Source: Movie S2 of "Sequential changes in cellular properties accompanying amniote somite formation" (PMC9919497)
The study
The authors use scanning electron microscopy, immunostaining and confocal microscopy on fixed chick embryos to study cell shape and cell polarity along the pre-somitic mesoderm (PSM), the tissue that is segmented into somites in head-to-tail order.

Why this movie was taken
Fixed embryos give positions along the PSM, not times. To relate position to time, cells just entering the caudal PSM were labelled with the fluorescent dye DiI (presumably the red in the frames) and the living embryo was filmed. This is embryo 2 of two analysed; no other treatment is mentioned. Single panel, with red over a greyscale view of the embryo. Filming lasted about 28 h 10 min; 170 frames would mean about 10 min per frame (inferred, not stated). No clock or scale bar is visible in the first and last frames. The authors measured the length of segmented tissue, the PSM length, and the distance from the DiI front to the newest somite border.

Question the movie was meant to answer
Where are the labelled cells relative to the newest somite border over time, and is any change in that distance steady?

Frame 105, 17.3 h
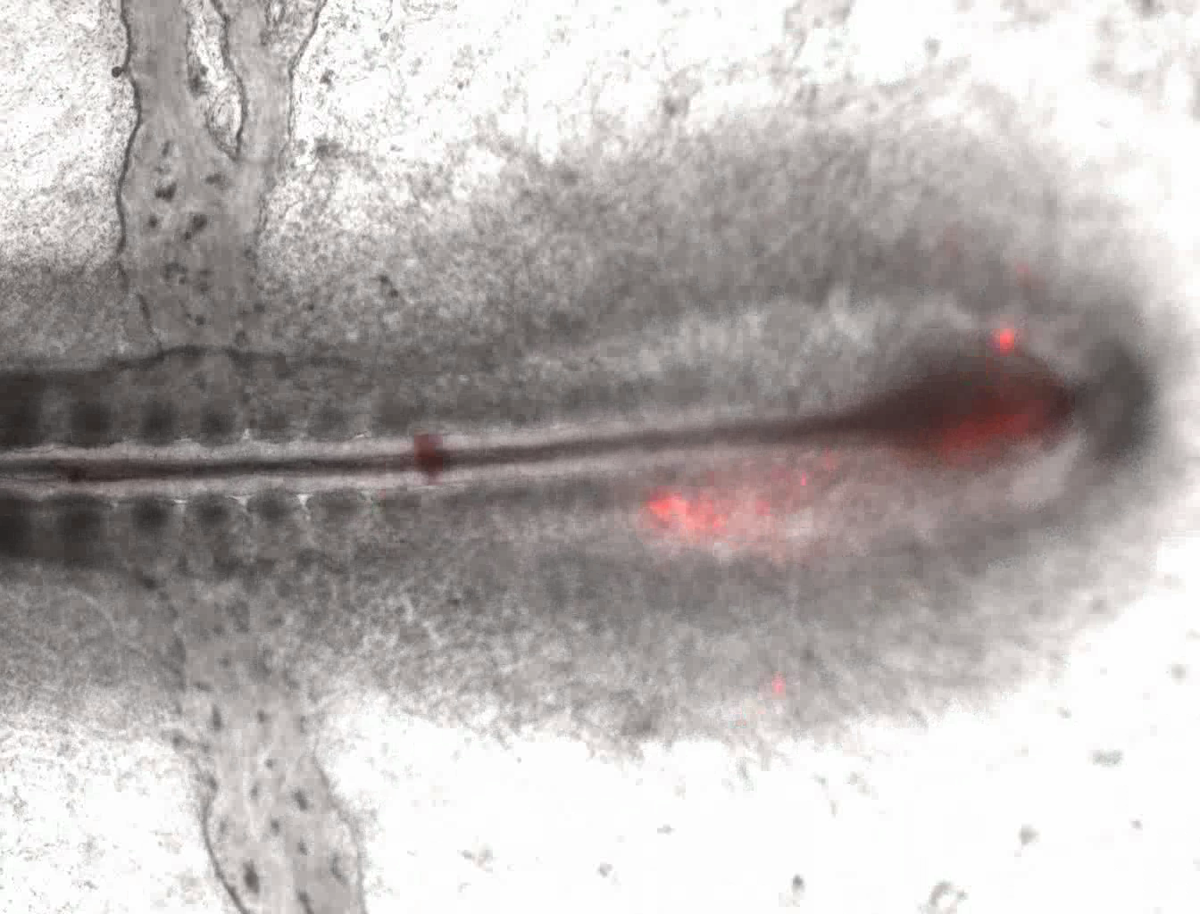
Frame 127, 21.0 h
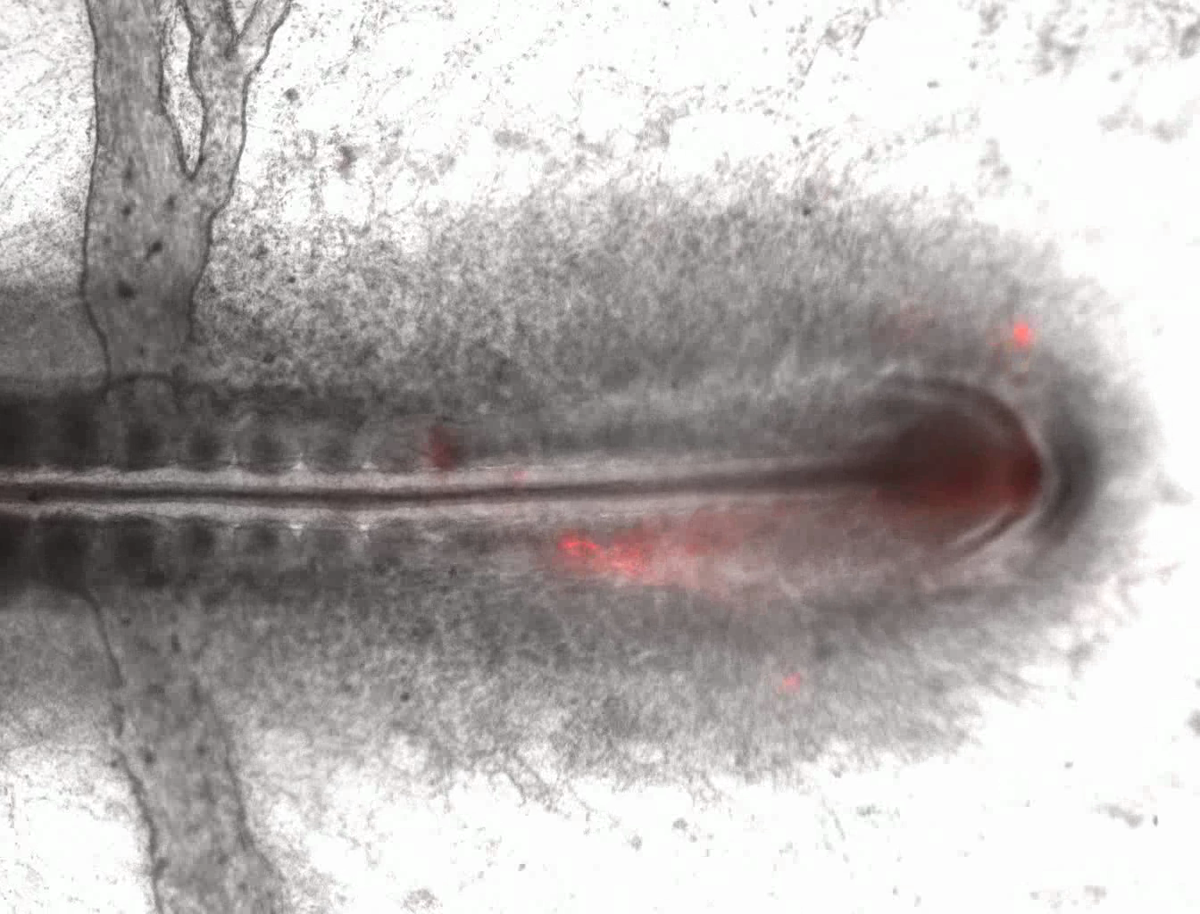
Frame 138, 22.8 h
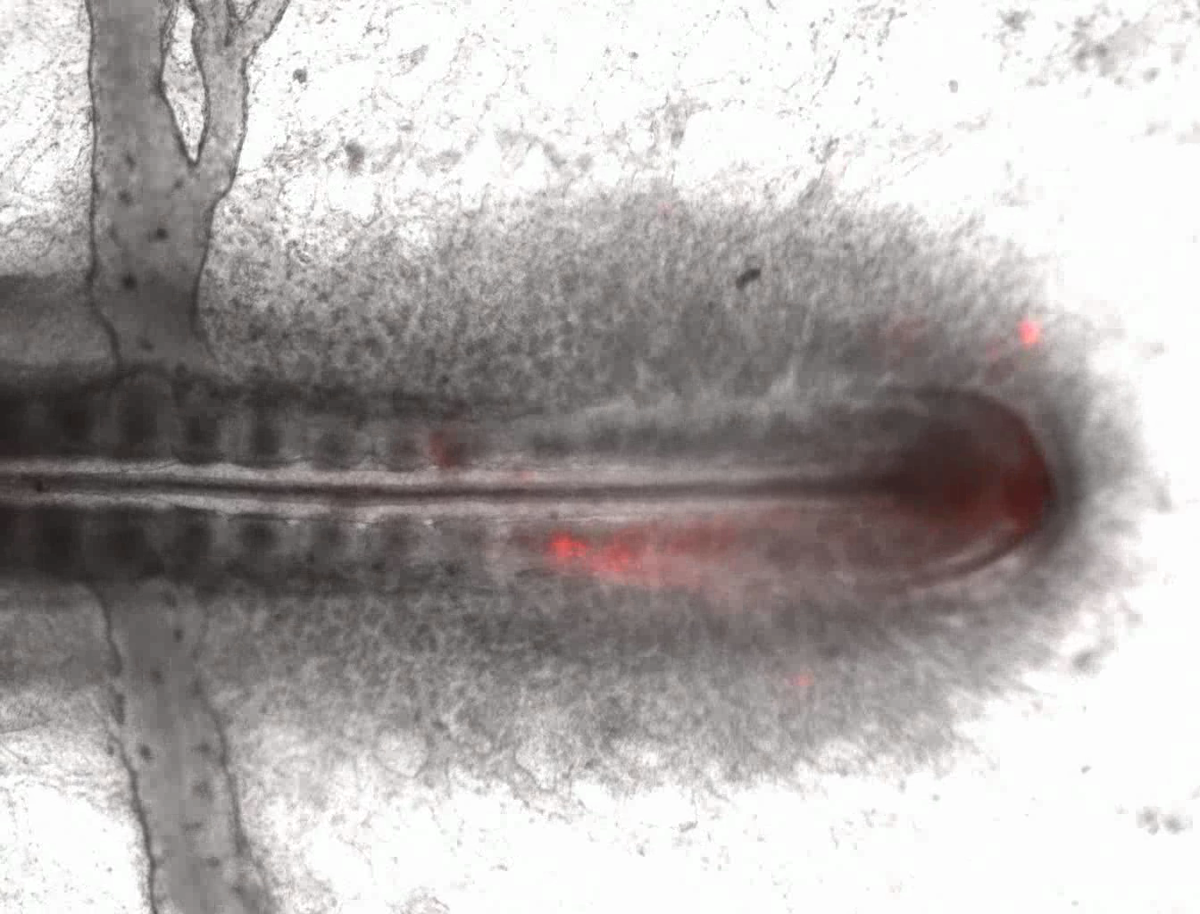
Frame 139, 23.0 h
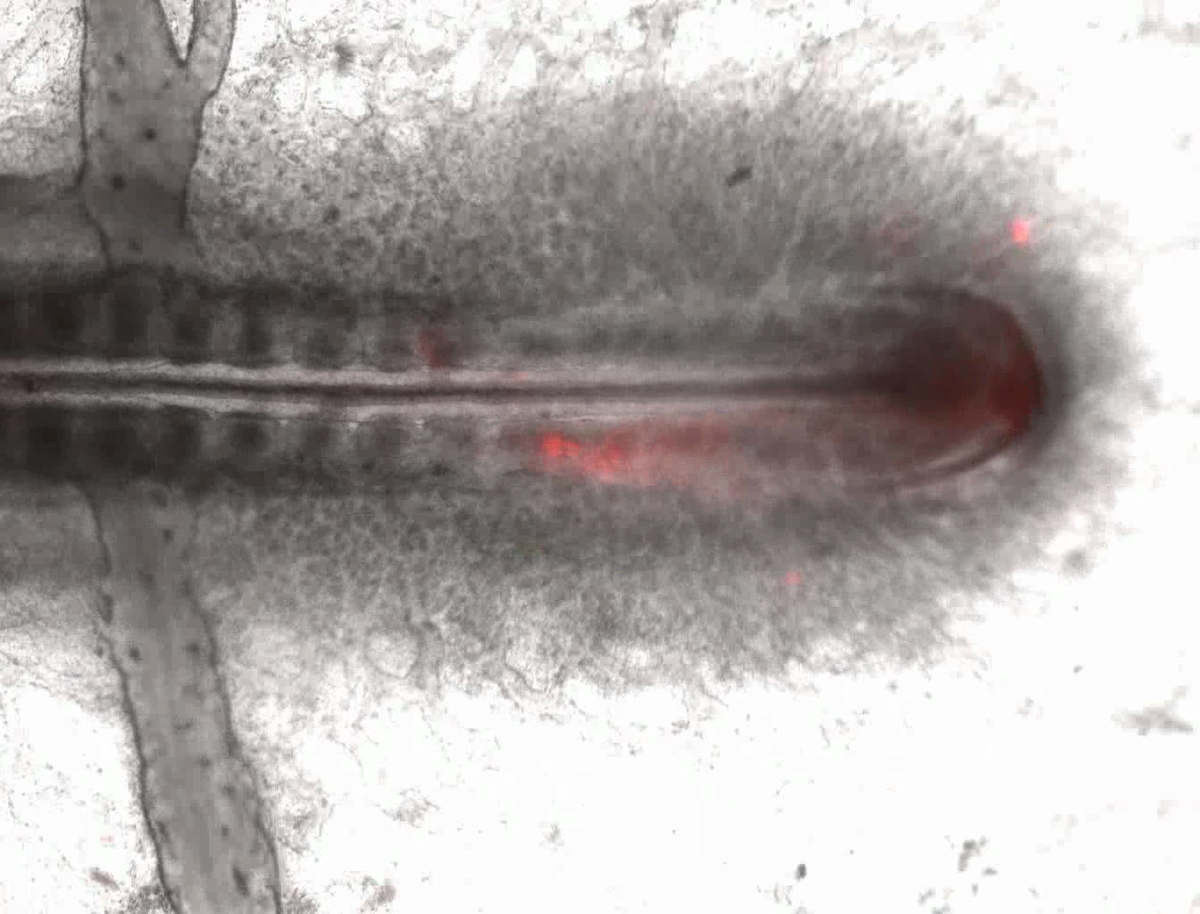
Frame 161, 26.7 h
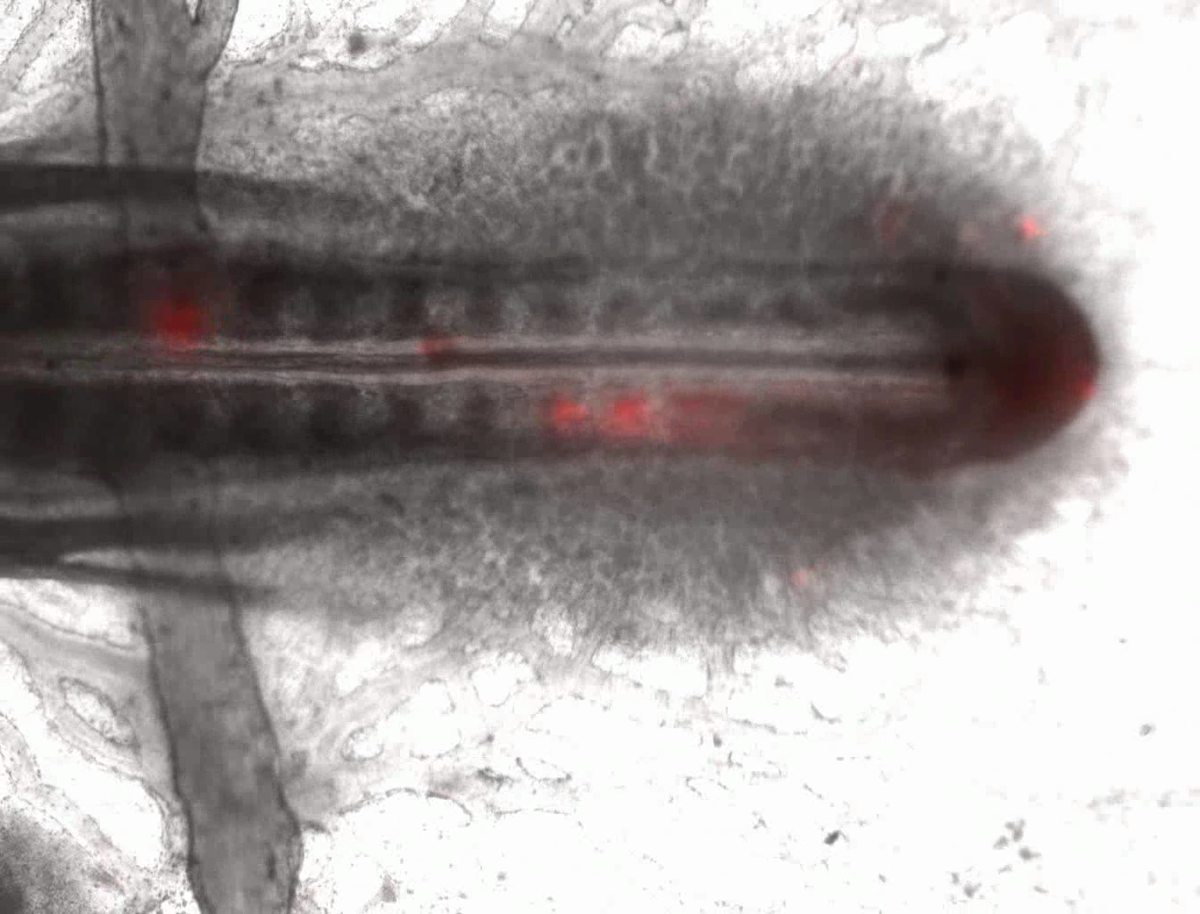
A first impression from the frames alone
The DiI front creeps headward by up to about one somite length while the trunk and stuck landmarks stay put. Seen: between about 19.2 and 24.8 h the transverse vessels, midline speck and stuck patch barely move, yet the DiI front closes much of its distance to the patch. By eye on the contact sheets this is nearly one somite length. Tracking of individual somites is less secure. The notes treat the approach as borders advancing over passive cells. If this is real, part of the closure comes from the label moving headward within the tissue. Inference: the anterior PSM may compact lengthwise as it epithelialises, labelled cells may move forward relative to the axis, or faint leading cells may become visible after refocusing at 17.3 h. Each would change how DiI distance is converted into time.

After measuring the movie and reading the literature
Dye creep is shared in part by somites
In one filmed chick embryo the dyed cells drift headward past marks that barely move, but neighbouring somites drift the same way, so the dye gains at most about a third of a somite on the best-tracked ones, and in a second embryo it gains nothing.

Limits first. The tests that would settle this, sparse label in 3D and marked neural tube, notochord and somites, cannot be run on these films. Embryo 2 is one embryo with one label, and one landmark, the vessel, speaks against a simple answer.

The creep itself is real. The foremost dyed granule closes 56 px, about 0.85 somite, on the stuck patch between frames 116 and 150. The granule is followed throughout, fixed red thresholds agree in direction, and the refocus falls before the window.

Its meaning is only partly as offered. Somite clefts and unsegmented mesoderm on both sides move headward with the dye. All five usable reference features do so, carrying 64-83% of the granule's motion against the patch and 55-79% against the midline speck; against the vessel, however, only one of five carries more than half. The patch is a poor reference because it stays still when the embryo drifts 45-66 px.

Measured within the mesoderm, the granule gains 9 px on cleft L225 and 16-20 px on four other features, up to a third of a somite. So part of the first reader's claim survives in embryo 2. The second clump gains too, so this is not only the tip. Compaction, cell mixing and a left-right or depth effect remain about equally likely: L225 itself runs 9 px ahead of its partner on the unlabelled side, while that side shows little shortening.

The gain does not repeat. In embryo 1, 0 of 1, the distance from front to a named cleft rises at four of four fixed thresholds, and the granule falls back as well. An earlier relative threshold gave the opposite sign, and one tread of the authors' plot, border 27, also falls.

The paper already shows the practical point: Figures 5g and 6g are staircases whose drops come with new borders and whose treads are nearly flat. For converting distance into time the effect is small: about 3-9% over 5.7 h in embryo 2, with the sign reversed in embryo 1.

A side result, somites and PSM slipping headward past a midline speck, has the same direction in two of two embryos, but rests on one speck each in an unknown layer, with stretch not excluded. Sliding between axial and paraxial tissues is probably known; the paper I expect to report it was not retrievable.

Overall: a real creep, largely shared by the somites, with a small unrepeated residual of undecided cause.

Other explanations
1. Lengthwise compaction of the labelled-side anterior PSM (first reader's idea), residual only. For: granule to L357 shrinks 9%, and both clumps run ahead of L357 (-56.4 and -51.4 against -36.6). Against: L225 to granule shrinks only 3%, L225-L357 lengthens 10 px, the unlabelled side shortens 3-5 px with errors of 3-4, embryo 1 lengthens. Likelihood 0.3.
2. Labelled cells intermingling forward or the clump changing shape. For: tip gains 5 ± 3 px more than the second clump. Against: most of the residual is shared by the second clump, so it is not a tip effect alone. Likelihood 0.3.
3. Side difference or projection (bend, tilt, tail folding). For: somite L225 also runs 9 px ahead of its unlabelled counterpart U230, so part of the residual is a left-right difference; widefield 5x, no z. Likelihood 0.3.
4. Dim label becoming visible after refocus. Against: refocus precedes the window, the granule moves, and fixed thresholds agree in direction. Likelihood 0.1.
5. Stage drift: cancels in distances. Rejected.

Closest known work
Nearest opened: PMC9919497, the source. Same embryos and the same distance, plotted border by border; left as new is only the comparison with named older clefts, the unlabelled side and fixed landmarks.
PMC11466625 (opened, passages): DiI clusters and axial-paraxial coupling in elongating chick; younger embryos, no slip of formed somites past midline in the passages read.
PMC4384752 (opened, passages): elongation slows towards 25 somites while somite formation stays about constant and PSM shrinks; explains the late fall in front-to-border distance, not granule-to-cleft change.
PMC2759537 (opened, passages): cell rearrangements in 3D during chick somite formation; possible source of the residual.
Benazeraf et al. 2017, cited in the source, is from memory the likely report of tissue sliding; not found in searches, a lead only.

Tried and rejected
My first embryo-1 front, set at 30% of a fading peak, seemed to approach the cleft by 41 px (382 to 341) and the 50% front fell from 387 to 360. Fixed thresholds on averaged frames reverse this, so I treat it as an effect of a threshold tied to a fading peak; it is still a measurement against me. A second red midline dot was dropped: it crosses the axis as the embryo shifts. Neural tube template motion was not used: its smooth edges carry little head-tail information. Clefts L97, L162, L295, L431, L515 and several upper peaks jump between neighbours. My earlier statement that only the label tip moves was wrong and is withdrawn.

